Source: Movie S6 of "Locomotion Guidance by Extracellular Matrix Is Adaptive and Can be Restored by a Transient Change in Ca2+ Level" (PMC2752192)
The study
The authors plate goldfish (Carassius auratus) keratocytes, fast-crawling cells cultured from scales, on coverslips coated with fibronectin, either as 10 µm-wide trails or uniformly. They study how the substrate guides cell movement and what intracellular calcium, integrins and actin flow do in it.

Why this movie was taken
It belongs to a set testing chemicals previously reported to activate integrins by changing their conformation. Here a live cell is exposed to dithiothreitol (DTT; 10 mM in the matching figure). It is a single grey-scale panel by interference reflection microscopy (IRM), with no fluorescent marker: darker areas mean closer contact between cell and glass, brighter areas a wider gap. Frames are 5 s apart; the printed clock (min:sec) runs from 15:00 to 39:55. The clock probably counts from DTT addition, but this is not stated for the movie. Any fibronectin trail is not marked in the frames. Scale bar 10 µm.

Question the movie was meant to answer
Do the cell's contact with the substrate, its shape and its movement change over time in DTT, and if so how?

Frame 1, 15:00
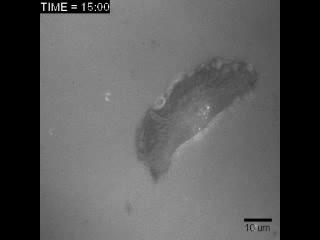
This is a single keratocyte, a fish-skin cell that crawls fast by coupling actin assembly at the front of a broad lamellipodium to myosin-driven contraction at the rear. Integrins spanning the membrane grip the fibronectin and link it to actin, so net movement depends on adhesions forming in front and letting go behind. DTT reduces disulfide bonds, and in integrins this can shift the extracellular domains toward the high-affinity state; the experiment asks what more active integrins do to grip, shape and travel. DTT is not integrin-specific, so other surface proteins may also be affected.

At 15:00 the cell still has the keratocyte crescent, roughly 55 µm from tip to tip, with a convex margin that is probably the front and a concave rear. The lamellipodium holds its membrane close to the glass, giving a broad dark IRM band behind the convex margin, while contact is looser under the central and rear region, where the cell body probably sits. The front is not uniform: a notch, a ring-like structure and a string of bright patches mark places where the edge is probably ruffling or lifted off the substrate. Fine streaks beside the pointed lower tip may be retraction fibres. One frame cannot show whether the cell is moving, or which features DTT caused.

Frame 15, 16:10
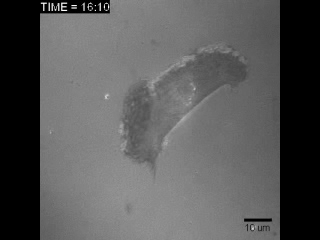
The cell is crawling, with its convex margin leading, so the front guessed earlier is confirmed. Front margin, cell body and concave rear all advanced about 5–8 µm over stationary glass in 70 s, roughly 4–7 µm/min, which means adhesions are still turning over along most of the rear. There, short fringes gave way to a smooth, taut edge, as expected if actomyosin tension pulls the membrane in once attachments let go.

The lower tip is the exception. It stayed fixed while the cell moved on, and was drawn into a thin tail. Integrins there are probably holding longer than elsewhere, though keratocytes also leave such tails without DTT.

At the front, the ring was lost by 15:25, but bright, shifting folds persist, probably ruffles where protruding actin lifts instead of sticking. At the notch they separate a closely attached lower lobe from the rest of the lamellipodium, so the two wings may be pulling partly independently. Without a pre-DTT view, none of this can be assigned to the drug.

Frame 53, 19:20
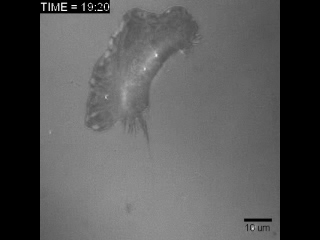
The keratocyte keeps crawling, and its front changes from lifting to spreading. Until about 18:15 the margin crept forward behind a bright, ruffled fringe. It then advanced faster, with the lower flank accelerating from about 2 to about 8 µm/min, while much of the leading fringe gave way to smoother, flatter lobes. More of the newly polymerised actin is probably being turned into protrusion as the edge catches the substrate. Contact is uneven, though: the new lower lobe has a mottled underside, so parts of it are only loosely attached. With lobes pushing on two faces, the cell is bent rather than a simple crescent.

The rear advanced at a similar pace, so adhesions there still release. Close contact now lines the rear edge, beside a widening gap under the cell body. The tail's tip, fixed earlier, was drawn in after 18:15, yet a fan of fibres now trails from that corner, with shorter ones at the upper wing. Retraction there is probably held up at discrete, slow-releasing attachments. The late speed-up may follow tail release, but timing alone cannot show that, or a DTT effect.

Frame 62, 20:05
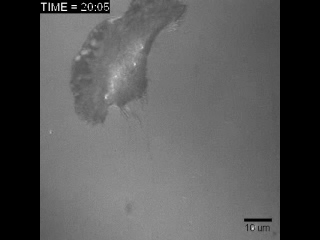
The rear behind the cell body suddenly stops while the front keeps running, so protrusion and retraction come apart. Until 19:20 that rear followed at about 9 µm/min; its lower part then halted at about 19:25 and its next part at about 19:40, all on one straight line, and moved less than 1 µm afterwards. The leading flank opposite advanced about 7–8 µm in 45 s (about 10 µm/min), stretching the cell there from roughly 22 to 28 µm. An abrupt halt along a line suggests a local limit, such as strong adhesions or a boundary in the coating, rather than a gradual loss of contraction. The rear nearer the upper wing still followed, and fibres at the trailing corner shortened, so some adhesions let go.

The front first smoothed as its bright fringe faded and the two upper lobes merged. From about 19:50, patches of lifted membrane returned, and a shallow notch reappeared between the flank and the upper wing, now partly out of view. The lower lobe stopped extending and drew back slightly as its cleft with the body deepened. Protrusion is probably being redistributed among semi-independent lobes. A DTT effect is plausible but unproven.

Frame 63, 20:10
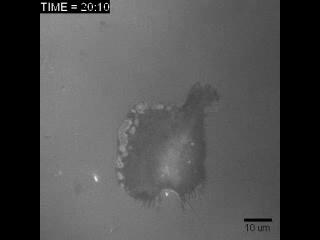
The cell did not jump: the field was moved to recentre it, and recording probably paused. Measured against marks on the glass, its outline changed by several micrometres, too much for 5 s at its earlier speed, so rates cannot be read here.

Across that gap the keratocyte pushed on in front while its rear stayed held. The leading flank gained about 5 µm, whereas the rear beside the cell body remained within about 1 µm of where it had stopped, stretching that region from about 28 to 32 µm. Release did continue at the sides: the upper wing was pulled in by about 10 µm, becoming a closely attached fan on a narrow neck with faint fibres left on the glass, and the lower lobe drew in by about 6 µm. The hold is therefore local to the rear, and contraction still works.

The leading edge went from a few lifted patches to a nearly continuous chain of them, so actin is probably still pushing, but more of the edge folds up instead of sticking. Between the lower lobe and trailing corner, both fringed with fine fibres, the edge forms a smooth arch, as expected when contractile tension pulls membrane between two anchored sites. No single cause, including DTT, can be assigned.

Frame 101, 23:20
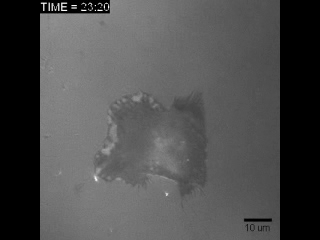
The keratocyte has almost stopped translocating: its rear is held along a straight line behind the cell body. Over 190 s that margin moved less than 1 µm, while the leading flank advanced about 4–7 µm and the front's lower corner about 9 µm. The corner reached its limit by about 21:45 and then held, with the cell stretched to about 36–40 µm front to rear. The band of close contact behind the cell body darkened and widened forward from about 4–5 to about 7–8 µm, so adhesion there is probably being consolidated faster than myosin can strip it off. Protrusion has also slowed, behind ruffles that never cleared, so a held rear is not the whole explanation.

Contraction and detachment continue elsewhere. The upper wing's fan drew in by several micrometres, leaving fringed fibres behind a new notch, and the lower side pulled inward by about 6 µm, widening its arch. The cell is becoming four-cornered, with tension probably strung between held corners. Persistent integrin grip under DTT would fit, but a locally stickier strip of substrate or general DTT damage would too.

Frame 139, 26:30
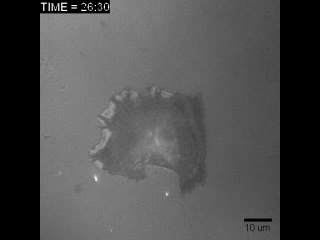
The keratocyte remains stalled, and its rear has settled into a straight, sharply bounded strip of close contact. The strip continued to widen forward to about 10 µm by about 25:00; its inner edge then stopped, although the cell above went on deforming, while the outer margin moved less than 1 µm in 190 s. Close contact that ends at two fixed, parallel edges suggests the substrate sets its limits, and 10 µm is the width of the study's fibronectin trails. The rear may therefore be bound to a trail, with more active integrins in DTT only strengthening that hold; IRM shows closeness, not integrin activation or grip strength. From about 24:35 a looser-contact stripe ran along the strip's lower part, so attachment within it is uneven.

Protrusion now works partly sideways. The front's upper lobe spread into the notch beside the upper wing, closing most of it by 25:25, so the wing is no longer a separate fan. The leading flank gained only about 2–4 µm (roughly 1 µm/min) behind shifting, lifted ruffles, so actin probably still pushes there with poor attachment.

Contraction and local release also continue: the lower arch deepened by about 3 µm, the front's lower corner drew in, and retraction fibres at both rear corners shortened or disappeared. A general loss of contractility is therefore less likely.

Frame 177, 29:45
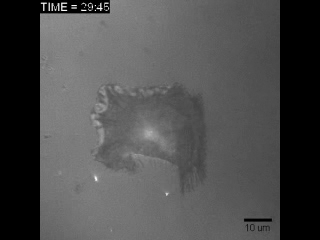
The stalled keratocyte is settling into a four-cornered shape, pushing out at its upper corners and pulling in along its lower side, while its rear stays held. The rear margin again moved less than 1 µm in 195 s. The front's upper corner filled out by about 5 µm, roughly half of it by 28:10 and the rest by the end, and the edge beside the upper wing later advanced about 3–4 µm. The lower leading flank made no net gain, so ruffling actin still protrudes only locally.

The lower arch rose by up to about 4 µm, and fine fibres spanned its edge from 28:40. From 28:10 the trailing corner also split into parallel, closely attached strands whose ends barely moved as the membrane between them receded or lifted. This suggests that contraction persists against discrete attachments that resist release.

Meanwhile the bright area under the cell body became compact, with faint rays; the centre is probably lifting under tension toward the corners, although IRM brightness is not a simple height scale. Slow adhesion release fits DTT-activated integrins, but does not prove them.

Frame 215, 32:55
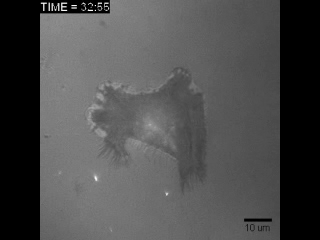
The keratocyte is still stalled, and its margin is now pulled into concave arcs between sites that hold or push. The rear margin again moved less than 1 µm in 190 s. The upper edge bowed inward by 30:50, while the corner beside the upper wing pushed out about 6 µm and became a blunt, ruffled lobe. Actin can therefore still drive protrusion, but mainly at corners; the leading flank gained only about 2 µm at a narrow nose.

The front's lower corner gave way most. Its lobe drew back, especially after 31:20, leaving a fan of fibres whose outer ends stayed near its former edge, and the adjoining arch rose about 5–6 µm. Contraction is probably emptying that lobe faster than its attachments release. The trailing strands also held, and the looser-contact stripe became clearer along the middle of the rear band, so attachment there is uneven though the band keeps its width.

The bright centre dimmed and spread, so the central lifting suggested earlier is not simply progressing. Slow integrin release in DTT still fits, as does binding to an unusually adhesive strip, without an untreated comparison.

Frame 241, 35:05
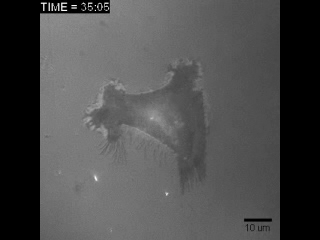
The stalled keratocyte is being drawn into a dumbbell: contraction thins the bridge between front and rear while both ends stay attached. The lower arch rose steadily by about 5 µm, cutting the narrowest part near the front from roughly 16 to 11 µm, and the bright centre shifted about 2–3 µm the same way. The retraction fibres beneath the arch lengthened, and the outer ends of the front-corner fan and trailing strands barely moved. Contraction is therefore probably still outpacing release at these attachments.

Protrusion is moving away from the old front. The leading flank narrowed to a nose that gained only about 1 µm, while the upper rear corner extended about 3 µm and nearly doubled in width behind ruffles. A thin, lifted fringe also appeared along the upper part of the rear edge from about 33:15, so that margin can still protrude, though the rear did not translocate. This suggests weakened front–rear polarity, compatible with persistent integrin adhesion in DTT but not specific to it.

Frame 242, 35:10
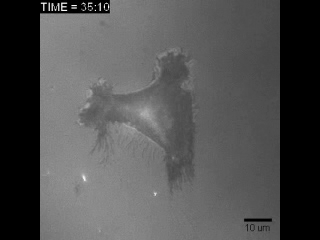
The stalled keratocyte has pulled back its old front and extended its upper rear corner, although recording probably paused here, as at the earlier recentring. The field was moved again; measured against marks on the glass, these multi-micrometre changes are too large for 5 s at earlier speeds, so no rates can be read.

The front nose drew back about 2–3 µm and much of its lifted fringe was reduced to separate patches, whereas the upper rear corner extended nearly 4 µm. Actin assembly is probably being concentrated there, strengthening the case for weakened front–rear polarity. The rear margin and trailing strand tips stayed within about 0.5 µm, so retraction at the nose shortened the cell.

Contraction continues: the lower arch rose about 1–2 µm, thinning the bridge from about 11 to 9 µm, and the front's lower lobe thinned to a stalk feeding fibres still held near their outer ends. In the middle of the rear band the looser-contact stripe became indistinct, perhaps through re-adhesion or refocusing, but it persisted lower down. Persistent integrin grip in DTT still fits, without being shown.

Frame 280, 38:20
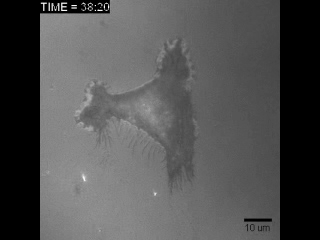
The keratocyte now extends mainly along its former rear, at right angles to its original travel. The upper rear corner advanced about 4 µm, at roughly 1.1–1.2 µm/min, tapering to dark, finger-like points with lifted membrane between them, so actin assembly probably continues there on patchy attachment. The new arm's closely attached core is about 9–10 µm wide and continues the line of the rear band to within about 2 µm, as expected if both follow one adhesive strip, perhaps a fibronectin trail. Because the trailing strand tips stayed put, that axis lengthened from about 53 to 57 µm.

The old front stays active: its nose regained about 1 µm behind a nearly continuous lifted fringe, and from about 37:30 its lower side began to spread again. Contraction still thins the bridge, from roughly 9 to 8 µm at its neck, and membrane receded between the held trailing strands. The front-corner fan shortened gradually, its outer ends fading to faint remnants by about 36:45, so those attachments are slow to release rather than permanent. The bright centre became diffuse from about 36:45, perhaps as tension redistributed, though refocusing could contribute. Slowed adhesion turnover in DTT remains plausible, not proven.

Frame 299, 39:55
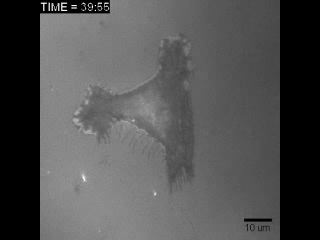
The keratocyte ends the movie stalled, still remodelling between attachments it has not released. The strand tips and rear margin again stayed within about 0.5 µm, while the upper rear corner gained nearly 2 µm in fits and became blunter, with close contact reaching near its tip. The sideways axis is now about 58 µm long, and faint lengthwise streaks in the rear band could be actin bundles aligned along it.

At the old front, activity shifted rather than progressing. Its lower side kept spreading, by about 1.5–3 µm, over the base of the old fibre fan, while the upper edge drew back about 2 µm, mostly after 39:05, and the nose gained about 1 µm. Less of its fringe is lifted, so new membrane there is probably sticking better. The arch stopped rising and the neck no longer thinned, so tension and attachment may be near balance.

Over the movie, a crawling crescent became an anchored, multipolar cell. Slowed integrin release in DTT would explain this, but so might attachment to a fibronectin trail, with or without the drug; IRM alone, without an untreated comparison, cannot separate these or exclude general DTT effects.

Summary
A keratocyte crawls when actin pushes out the lamellipodium, integrins hold new membrane to the substrate, and myosin-driven contraction pulls forward a releasing rear. At 15:00–16:10 these steps were coupled: a crescent-shaped cell advanced convex side first at about 4–7 µm/min, leaving one slow-releasing tail. At about 19:25–19:40 the rear behind the cell body stopped abruptly along one straight line while the leading flank ran on at about 10 µm/min. The field was then recentred, so rates across 20:05–20:10 are unknown.

From 20:10 the rear moved less than 1 µm per interval. Close contact behind it darkened and widened from about 4–5 to 10 µm by about 25:00, then kept two fixed, parallel edges, while the front pushed behind lifted ruffles. Margins bowed inward, so contraction probably continued against held sites. By 35:05 the cell was a dumbbell with long retraction fibres. From about 31:15 the upper rear corner had also extended in line with the rear band, making that axis about 58 µm long at 39:55. Front–rear polarity had become multipolar.

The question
The movie answers partly. Contact, shape and movement clearly changed, but it cannot show that DTT caused this. The rear crawled until about 19:25 and hardly moved to 39:55. Tightening was local: the rear band darkened between 20:10 and about 25:00, whereas average contact under the whole cell did not increase steadily. The crescent became four-cornered (29:45), a dumbbell (35:05), then multipolar (39:55). In companion movies, single cells without DTT crawled at about 10 µm/min (mock photolysis) and 18 µm/min (before calcium uncaging); the latter kept close contact nearly to its leading margin. The DTT cell's lasting stall and lifted front thus differ, but this is one cell, its first 15 minutes are absent, and IRM reports closeness, not integrin activation or grip strength.

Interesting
1. The rear may have been caught on a fibronectin trail. It halted on a straight line, its contact filled a strip 9.5–10 µm wide, and the new arm continued that strip. In the companion MnCl2 movie a cell also ends filling a straight 10 µm strip, in the same orientation. Two integrin-activating treatments may thus strengthen binding to a trail, although trail geometry alone could contribute. I am fairly confident of the strip, less of the trail; labelled fibronectin, uniform coating and an untreated cell crossing a trail would test it.

2. The rear stayed held while the cell stretched from about 22 to 36–40 µm. In other keratocyte work, stretch can trigger calcium entry that promotes release, and in a companion movie calcium uncaging is followed by detachment. Either that signal failed or the adhesions did not respond. I am confident of the holding, not the cause; calcium uncaging in DTT, alongside labelled adhesions, would separate these.

3. The front kept lifting while the rear stayed close, so DTT, if responsible, did not raise attachment uniformly. The simplest guess is that the rear sat on fibronectin and the front on bare glass; active integrins accumulating at older adhesions would also fit. Labelled fibronectin, activation-specific integrin antibodies and actin-flow imaging would distinguish them.

